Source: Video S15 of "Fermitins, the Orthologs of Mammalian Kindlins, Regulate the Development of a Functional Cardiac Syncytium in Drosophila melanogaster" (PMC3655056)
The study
Fermitin 1 and Fermitin 2 (Fit1, Fit2) are the two fly orthologs of Kindlin-2, a protein that binds integrins and acts in cell adhesion. The authors remove or silence these genes, alone or together, and examine the structure and beating of the adult heart, a tube made of paired cardiomyocytes.

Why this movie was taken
It is one of a set comparing a control with different Fit1 and Fit2 genotypes. This fly carries Fit1Δ161, a 1.7 kb deletion in Fit1, and Hand-Gal4 drives Fit2 RNAi in the cardiomyocytes (also in pericardial nephrocytes and gut enterocytes). The adult female, 5-7 days old, was opened from the ventral side in artificial haemolymph to expose the heart against the dorsal cuticle; the method films abdominal segments A2 and A3. This is the greyscale video of the heart itself, not the frame-subtracted movement movie. No fluorescent marker; single view. 300 frames cover about 10 s (about 30 frames per second). No scale bar; the orientation is not stated.

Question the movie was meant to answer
How does the heart wall move in this genotype, in amplitude, rhythm and timing between different regions?

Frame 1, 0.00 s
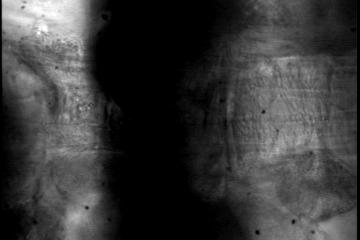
The adult fly heart is a contractile tube attached beneath the dorsal cuticle. Its wall is one layer of paired cardiomyocytes whose largely circular myofibrils narrow the lumen when they shorten, and a sheet of longitudinal muscle lies along its ventral side. The beat is myogenic: electrical excitation and calcium spread from cell to cell, so neighbouring regions should contract in a coordinated sequence and then relax, driving haemolymph along the tube. Integrins anchor myofibrils to the matrix and to cell borders, and kindlins such as Fit1 and Fit2 help activate them. With Fit1 deleted and Fit2 silenced in cardiomyocytes, the experiment tests whether force still becomes organised wall movement when both are depleted.

The heart probably runs across the field, crossing under a pigmented cuticle band that hides its middle. In the better exposed stretch, two roughly parallel margins probably mark its opposite walls, widely separated. Fine ribbing across the tube fits circular myofibrils, and fainter lines along it fit longitudinal muscle, so some fibrillar order seems to remain. One frame cannot separate a relaxed heart from one held open or poorly contracting, and without a scale or control I cannot call it dilated.

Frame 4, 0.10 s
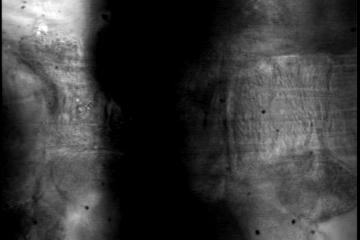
The heart wall shifts only slightly over this tenth of a second, and the tube does not close. In the better exposed stretch, one margin moves outward by a small amount while the opposite margin stays nearly in place. The circular ribbing and some longitudinal lines change in sharpness and position, and an oblique edge beside the tube becomes clearer. Most of this has appeared by the first frames, with little added afterward. Fixed specks do not move with it, so the tissue is moving, probably partly through the focal plane. The stretch beyond the pigmented band changes much less.

This could be the end of relaxation, a weak local contraction, or passive pulling by a neighbouring region or body-wall muscle. In flies with a normal beat, a full contraction takes a few tenths of a second, so this interval is too short to judge amplitude or rhythm, or to call the difference between regions a loss of coordination.

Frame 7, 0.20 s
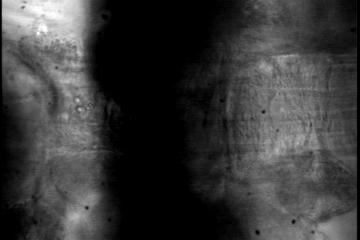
The stretch with the droplet cluster probably starts to contract on its own, after a near-pause at 0.13 s. A cluster of small refractile droplets, probably fat or cells clinging to the heart, turns bright-centred, slightly at 0.17 s and clearly by 0.20 s. Over the same frames the fibres on either side of it begin to shift toward the midline, so the movement is partly transverse and not only a change of depth, although it is still very small. Nearby ribbing softens as the wall leaves its resting plane.

Beyond the pigmented band, the better exposed stretch changes only subtly: its circular ribbing loses a little contrast, one longitudinal line sharpens, and its two margins stay as far apart as before. That looks more like a slight pull from the neighbouring tissue than a beat of its own. The two regions are therefore mechanically linked, but a visible contraction on one side has not yet produced one on the other. Body-wall or longitudinal muscle tugging on the heart remains an alternative.

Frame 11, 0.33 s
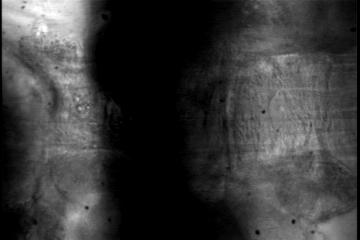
The stretch with the droplet cluster completes the shortening phase of a weak contraction and begins to relax, while the better exposed stretch does not beat. Around 0.27-0.30 s the fibres on opposite sides of the droplets have both moved toward them, by roughly a twentieth of the visible width and somewhat more near the midline. A curved dark fold beside the droplets looks longer, and the fine longitudinal lines below it are sharper. By 0.33 s these changes are reversing. The droplets hardly change place, as expected if they lie near the midline toward which both sides are drawn.

This opposed movement is what shortening circular myofibrils would produce, so local cardiomyocytes are the likely source, with some tilt or movement through focus added. Longitudinal or body-wall muscle is less likely, because a tug should carry both sides the same way.

Beyond the pigmented band, the circular ribbing and an oval outline become clearer by 0.33 s, yet the two margins keep their spacing. Excitation may have failed to cross, or that stretch may be unable to respond; one unmatched twitch cannot decide.

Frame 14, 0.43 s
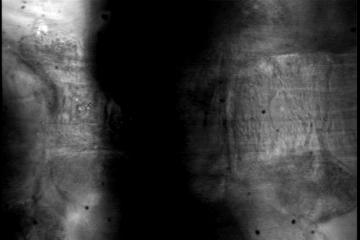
The stretch with the droplet cluster finishes relaxing and then lies still, while the better exposed stretch remains at rest. Most of the change comes by 0.37 s: the droplets lose their broad bright centres and become smaller and harder-edged, short circular lines sharpen beside them, and the fibres on both sides return outward. Little is added by 0.43 s.

The droplets turned bright-centred by 0.20 s, so the whole excursion lasts about 0.2 s and ends where it began. The hard-edged state is therefore rest, and the broad-ringed state marks contraction. Complete recoil means that the matrix and suspending tissue still pull this wall back open, though one excursion does not establish a rhythm.

Beyond the pigmented band, the circular ribbing and a transverse line change only subtly, and the two margins keep their spacing. Cardiomyocytes in one region can thus shorten without a visible response in the other. The shortening is small, which could reflect weak force transfer after kindlin depletion, but this region's normal stroke is not known.

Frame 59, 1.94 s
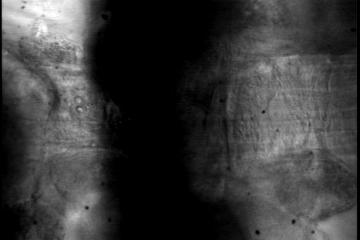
The better exposed stretch beats three times in quick succession and then relaxes, while the droplet stretch keeps a faster rhythm. The first beat starts at about 0.9 s, and the lumen is narrowest at about 1.04, 1.44 and 1.81 s. Each time both margins move inward and the width falls by roughly a fifth to a quarter, so these are substantial contractions, although the lumen stays open. One margin moves farther than the other. By 1.94 s the wall is back near its state at 0.43 s, without visible loss of resting width.

A smooth oval patch, perhaps a gap between fibres, reports the local strain. It is tall and pointed just before the first and third beats, when the margins briefly move outward, small and rounded at peak narrowing, and pointed again during recoil, as at 1.51 s. The wall may therefore be stretched by haemolymph or by neighbouring muscle before it shortens.

Across the pigmented band, the droplet stretch contracts at about 0.67, 0.94, 1.30, 1.57 and 1.87 s. The first of these has no matching beat; those at 0.94 and 1.30 s are followed by narrowing within 0.1 s, and that at 1.57 s after 0.2 s. Excitation may cross only some of the time.

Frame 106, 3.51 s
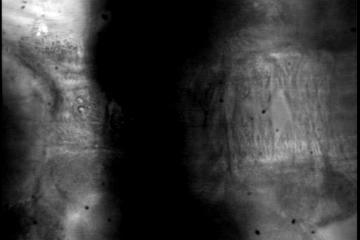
The better exposed stretch pauses for about 1.5 s while the droplet stretch goes on contracting. The droplet stretch shortens and relaxes at about 2.27, 2.64 and 3.04 s, each time for less than 0.2 s, and the better exposed margins hardly move. The pause is therefore local. A failure of excitation to cross the pigmented band would explain it, though so would a stretch that is excited but does not contract.

At 3.44 s the smooth patch in the quiet stretch starts to narrow, and by 3.51 s it is a tall, pointed wedge between ribs that have become straighter and more parallel. The tube does not narrow in this phase: both margins move slightly outward, widening it by about a twentieth. The circular fibres are thus being stretched rather than visibly shortened, perhaps because haemolymph is pushed in from a contracting region outside the field, or because longitudinal muscle pulls on the wall. The longitudinal lines fade, so part of the change may be a shift in depth.

Across the pigmented band, the droplets become broad-ringed again by 3.51 s, just after this stretching begins. That order makes the droplet stretch an unlikely source of the pull.

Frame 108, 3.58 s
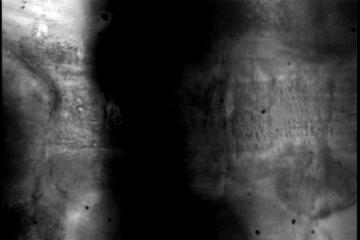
The stretched wall now shortens and the tube visibly narrows. Both margins move inward between 3.51 and 3.58 s, although a shift in focus may exaggerate this. The circular ribs change from long and straight to short and finely broken, and the wedge-shaped patch gives way to a smaller rounded outline, as expected if circular myofibrils are first stretched and then pull the walls together.

The contraction is uneven: by 3.55 s the margin nearest the oblique edge is already tilting, because part of it is drawn in farther than its neighbour. A rounded body outside that margin, possibly a pericardial nephrocyte, becomes better defined, probably as the wall drags on its attachments. The lumen still stays open.

Across the pigmented band, the droplet stretch contracts at almost the same time: its droplets are broad-ringed and the fibres on both sides are drawn toward them at 3.55-3.58 s. Its shortening is much smaller. After a series of local contractions without a partner, this one is shared, so the two regions can still act together. Conduction between them or a common driver could explain that.

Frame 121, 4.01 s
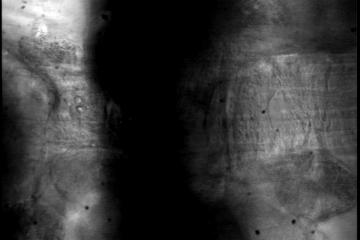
The better exposed stretch holds its contraction briefly, then relaxes fast and almost completely. The tube is narrowest at 3.61-3.65 s, by a little under a quarter, but by 3.71 s both margins have sprung outward, the one away from the rounded body farther, and by 3.81 s the wall is nearly at rest. This beat therefore lasted about 0.3 s from first strain to recoil. Calcium removal has probably let the myofibrils release, while matrix and suspending tissue pull the wall open. The rounded body fades and the oblique edge returns as that drag ends.

At 3.71 s a pointed patch and straight ribs reappear during relaxation, but the margins are now inside their resting position rather than outside it. The pointed shape therefore marks an intermediate wall state or depth and does not by itself show that the wall is stretched.

From 3.81 s this stretch stays quiet, its patch settling into a tall oval. Across the pigmented band, the tissue relaxes earlier, by about 3.7 s, and then contracts again from 3.95 s, with broad-ringed droplets and fibres converging on them by 4.01 s. This next contraction has no visible partner, consistent with intermittent coupling between the regions.

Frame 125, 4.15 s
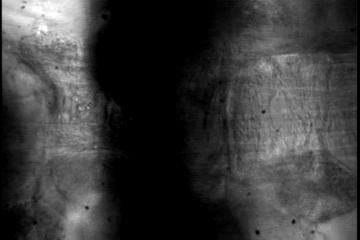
The stretch with the droplet cluster relaxes from its latest contraction, while the better exposed stretch stays almost at rest. The droplets are still broad-ringed at 4.01 s, shrink from 4.05 s and are small and hard-edged by 4.11-4.15 s, as short circular lines and a fine longitudinal line sharpen beside them. The fibres on both sides move back outward, and the curved fold loses its tapered lower end as the wall returns to its resting depth.

This repeats the shortening and recoil seen between 0.20 and 0.37 s, including its duration of about 0.2 s. A movement so stereotyped, with opposite sides converging and then separating, makes recurring contraction of local cardiomyocytes more likely than tugging by body-wall or longitudinal muscle.

Across the pigmented band both margins keep their spacing, and the smooth patch becomes only slightly smaller and more pointed. That may be slight strain passed along the tube. A complete local contraction has thus produced no beat there, which strengthens the case for poor coordination between regions but does not show whether conduction or the response to it has failed.

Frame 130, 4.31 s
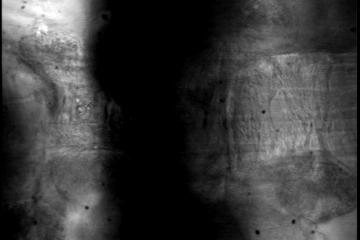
The better exposed stretch of heart stays relaxed, so the slight strain at 4.15 s did not lead into a beat. Its margins keep their spacing. The smooth patch regains a slightly broader outline and the circular ribs beside it become a little clearer, a small, gradual change that fits the wall settling at rest or drifting in depth, not myofibrils shortening.

This stretch has now gone about half a second since it relaxed at 3.81 s without another visible contraction, whereas its peaks near 1.44 and 1.81 s were less than 0.4 s apart. The interval between beats therefore varies widely. Irregular pacemaking or excitation that fails to spread could each explain it, and the local contraction across the band at 3.95 s, which had no partner here, favours failed spread.

The droplet stretch is also at rest. Its droplets' rings become slightly clearer and the curved fold regains some of its lower end, probably slow settling after relaxation.

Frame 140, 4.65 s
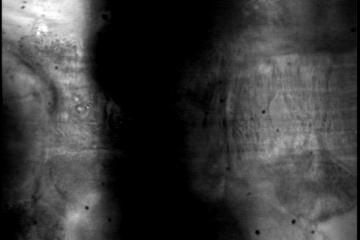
The two stretches of heart keep different schedules: the droplet stretch contracts and relaxes while the better exposed stretch rests, and then contracts again early as the latter begins to beat. Near the droplets, bright rings broaden by 4.41 s and the opposing fibres are drawn in by 4.48 s; by 4.55 s the droplets are small and hard-edged again and the fibres have moved back. A new contraction starts by 4.65 s. These starts are about 0.23 s apart, compared with about 0.46 s between the two before, so this stretch is not strictly regular either.

Across the pigmented band, little changes until 4.58 s. By 4.65 s the circular ribs are straighter, the smooth patch narrower and more pointed, and the upper margin blurred. Unlike the start of the 3.44 s beat, the margins do not first move outward, and narrowing is only just beginning, if at all. About 1.2 s separates these two onsets, with the droplet stretch's contractions at 3.95 and 4.41 s unmatched between them. Intermittent conduction fits, and the early second contraction may be the impulse that crosses, though a driver outside the field could start both.

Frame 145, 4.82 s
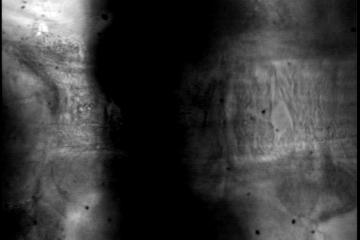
The tension seen at 4.65 s becomes a full local beat, and the better exposed stretch narrows and has largely reopened by 4.82 s. By 4.72 s its width has fallen by roughly a quarter, mostly because the margin away from the rounded body is drawn inward. The wall holds there to 4.75 s, then recoils quickly. Fine streaks appear outside both margins and the rounded body sharpens while the tube is narrow, probably because attached tissue is being pulled; both effects fade on reopening. The smooth patch is rounded at peak narrowing and pointed on either side of it, which supports reading the point as an intermediate wall state.

These cardiomyocytes can therefore shorten substantially, but they do not close the lumen.

Across the pigmented band, the droplet stretch contracts together with this beat. It starts only about 0.03 s before the better exposed margins move in, peaks at about 4.72 s, and is back to small, hard-edged droplets by 4.82 s. It relaxes first because its contraction is shorter, not because the order of excitation has changed. This close match, after two contractions that had none, fits excitation that crosses on some occasions and fails on others.

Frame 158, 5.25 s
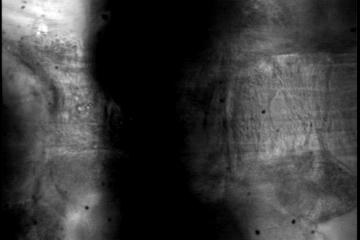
The better exposed stretch completes its relaxation and then rests, while the droplet stretch contracts once more alone. Most of the remaining recoil is over by 4.88 s: the margin away from the rounded body springs outward, and the smooth patch broadens from a narrow diamond into an oval as the taut circular ribs beside it lose their parallel alignment. Fine longitudinal lines come back into view, so the wall also returns to its resting depth. After slight settling to 4.95 s, little moves through 5.25 s. From first tension to near-full reopening this beat took about 0.25-0.3 s, like the previous one, so these cardiomyocytes still release promptly; the irregularity probably lies more in when they are excited than in how they relax.

Across the pigmented band, the droplet stretch starts another contraction at about 5.08 s, roughly 0.43 s after its last. The droplets are broad-ringed and the curved fold longer at 5.12-5.18 s, the opposing fibres are drawn together as before, and the wall is relaxing by 5.25 s. Its stroke is as large as when the other stretch beats with it, so it does not depend on that stretch's pull. The absence of a partner again favours poor coupling.

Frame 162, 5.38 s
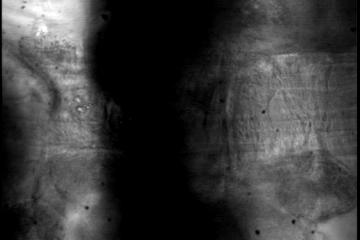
The stretch with the droplet cluster starts contracting again, early, while the better exposed stretch is still at rest. It has just finished relaxing: the droplets settle from 5.25 to about 5.32 s. By 5.38 s they are broader and bright-centred again, the curved fold darkens and its lower part moves slightly toward them, the fine longitudinal line below loses contrast, and fibres on both sides begin to converge. A change within about 30-60 ms fits fast muscle shortening better than slow settling. The droplets hardly change place because both sides close on them.

The previous contraction started at about 5.08 s, so this one follows after about 0.3 s, shorter than the 0.4 s or more that usually separates them. The early contraction at 4.65 s was followed almost at once by a beat across the pigmented band.

Across that band, both margins still keep their spacing and the smooth patch is only slightly broader, with no sign of tension by 5.38 s. Whether this contraction will have a partner cannot yet be said.

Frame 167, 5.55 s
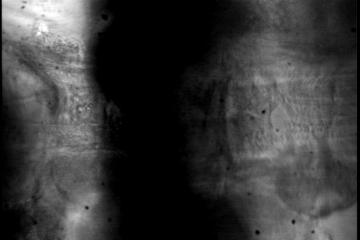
The better exposed stretch beats again, about 0.07 s after the contraction of the droplet stretch that began at 5.38 s. This wall is still at rest at 5.42 s; by 5.45 s the ribs are blurred and straighter and the upper margin is moving in, with no outward stretch beforehand. The tube is narrowest near 5.48-5.52 s, again by roughly a quarter, with short ribs, a small rounded patch and a better defined rounded body. By 5.55 s the patch is pointed and the ribs soften while the width stays small, probably the start of release.

These beats begin about 0.8 s apart, against 1.2 s before, so the rhythm is irregular although their strength is similar.

Across the pigmented band, the droplet stretch is fully drawn in at 5.42 s, and its droplets are hard-edged again by 5.55 s as it relaxes. In this beat and the one at 4.65 s, the droplet stretch leads by no more than 0.1 s and no stretching comes first, whereas at 3.44 s the wall was stretched before the droplet stretch moved. Intermittent conduction from the droplet side, with some beats started from elsewhere, is a reasonable guess. Mechanical pulling cannot explain the unmatched contractions well, but it may help set the timing.

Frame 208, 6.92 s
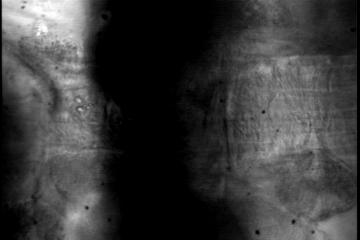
The better exposed stretch settles into three beats about 0.43 s apart, narrowest near 5.95, 6.39 and 6.82 s, and reopens to about its earlier resting width after each. This is its steadiest run so far, with a narrowing of about a fifth each time and no obvious fatigue or lasting contracture. In each beat the wall is first stretched: the smooth patch is drawn into a tall wedge, the ribs straighten and the margins move slightly outward, as at 6.66-6.72 s, before the tube narrows from about 6.76 s. At 6.82 s a dark crease borders the now small, rounded patch, suggesting local buckling under uneven strain. Most reopening falls between 6.86 and 6.92 s.

Across the pigmented band, the droplet stretch contracts at about 5.82, 6.05 and 6.49 s and starts again at 6.92 s. The first is followed by narrowing of the other stretch within 0.1 s, but the next two only after 0.27-0.3 s, when the droplets are already hard-edged and relaxed. Both regions can therefore share a similar interval while their delay changes. Slow conduction, or two rhythms entrained to each other, could produce that; stretching before each of these beats suggests that muscle or haemolymph from outside the visible stretch also acts on the wall.

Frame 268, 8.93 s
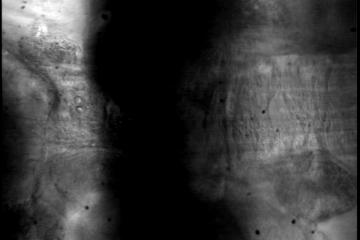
The better exposed stretch beats three more times, pauses, and begins another beat, while the droplet stretch contracts almost throughout. The former is narrowest near 7.48, 7.69 and 8.14 s. The first two beats are only about 0.2 s apart, so this wall can be excited again almost as soon as it reopens, and the second is the shallower. It then rests at its earlier width, with an oval patch, from about 8.3 to 8.86 s. By 8.93 s its ribs are straighter, its patch pointed and its upper margin blurred, the onset of tension.

Across the pigmented band, the droplet stretch contracts at about 6.92, 7.19, 7.56, 7.99, 8.43 and 8.86 s, and so keeps an interval near 0.4 s apart from one shorter gap. In the last two contractions the droplets are broad-ringed and the curved fold tapered at 8.49 and 8.93 s, with a long hard-edged rest between them. The contractions at 6.92 and 8.43 s have no partner. The one at 7.19 s is followed by narrowing after about 0.2 s, and those at 7.56 and 7.99 s within 0.1 s.

Excitation that crosses only intermittently, and with a variable delay, fits this best. An extra pacemaker outside the field could contribute to the close pair.

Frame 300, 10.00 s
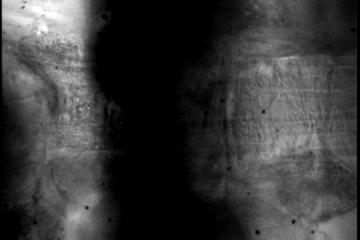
The better exposed stretch makes three beats, the last two in quick succession. The tension seen at 8.93 s becomes its deepest narrowing, about a quarter, near 9.02 s. After a rest, the wall is stretched at 9.50-9.53 s, narrow by 9.63 s as the rounded body sharpens, and reopened by 9.73 s with a pointed patch. Only a brief near-rest follows before it narrows again by 9.87-9.90 s and reopens by 10.00 s. With these peaks about 0.25 s apart, against 0.6 s just before, the rhythm is clearly irregular. In the second of the pair one margin moves in less far, although the other moves as before; incomplete recovery of calcium stores or excitability could explain such a slightly shallower beat.

Across the pigmented band, the droplet stretch contracts at about 8.86, 9.30 and 9.73 s, a regular 0.43 s apart. The first and last are each followed within 0.1 s by narrowing of the better exposed stretch. The middle one is followed only after about 0.27 s, when the droplets are already hard-edged. The delay is therefore not fixed, which fits intermittent or variably slow coupling better than a single wave running along the tube. The lumen never visibly closes; one fly alone cannot assign these defects to kindlin loss.

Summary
The fly heart is a myogenic tube: excitation spreads between paired cardiomyocytes, and shortening circular myofibrils pull both walls inward. Fit1 and Fit2 should help integrins anchor those fibrils. Here both visible stretches contract, but not together. The better exposed stretch beats 15 times in 10 s, narrowest at about 1.04, 1.44, 1.81, 3.61, 4.74, 5.52, 5.95, 6.39, 6.82, 7.48, 7.69, 8.14, 9.02, 9.63 and 9.88 s. Each beat reduces its width by about 19-25% without closing the lumen, and it reopens to the same width within about 0.3 s, so no contracture develops. The droplet stretch, across the pigmented band, contracts 26 times. Fibres on its two sides converge on the droplets by roughly a twentieth to a tenth of their separation for less than 0.2 s, then recoil fully. The broad-ringed droplets mark contraction and the hard-edged ones rest.

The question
Largely answered for this fly. Rhythm: the better exposed stretch is very irregular, with peak-to-peak intervals of about 0.2-1.8 s; the droplet stretch is more regular, mostly 0.36-0.47 s with seven shorter gaps of 0.23-0.30 s. Amplitude: substantial but incomplete in the first stretch, where one margin moves more, and small in the second. Timing: 11 of the 26 droplet-side contractions have no partner, including those at 2.27, 2.64, 3.04, 3.95, 5.08 and 8.43 s. The 15 that do are followed by narrowing after 0.03-0.1 s in ten cases and 0.2-0.3 s in five. In the study's other hearts filmed the same way, the regions compared beat one-to-one at nearly constant intervals: 0.43-0.54 s in the w1118 control, 0.33-0.40 s with Fit1Δ161 alone, and 0.37-0.50 s with Fit1Δ161 and the undriven Fit2 RNAi. The regional mismatch is therefore absent from those three, which points to Fit2 silencing added to Fit1 loss. One fly per genotype, the hidden middle and movement through focus keep this from being proof.

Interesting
1. The contractions unmatched across the band resemble intermittent conduction block, since the delays of matched beats cluster at 0.1 s or less. In flies depleted of talin, another integrin-linked protein, myofibril ends lose their apposition between cardiomyocytes and contraction falls (PMC4482443); damaged junctions might similarly impair spread here. The mismatch is clear, its cause a guess. Calcium imaging of both regions, with electrical recording, would separate failed excitation from failed force transfer.

2. In nine of 15 beats the better exposed wall is first widened by about 3-7%, with the patch drawn into a tall wedge, and only then narrows. In the other six there is no such stretch, and most of these follow the droplet side within 0.1 s. Beats may therefore start from two directions, with a neighbouring contraction sometimes pushing haemolymph in or pulling the wall first. Part of the widening could be a focus shift, so confidence is low to moderate. Filming a longer length of heart, or pacing one end, would test it.

3. Inward movement of the margin that moves more is larger after long pauses (3.61, 4.74, 9.02 s) and smaller after short ones (7.69, 9.88 s), though total narrowing varies less. Incomplete calcium recovery could contribute. The trend is moderate over 14 intervals in one fly. Pacing at controlled intervals while imaging calcium would test it.

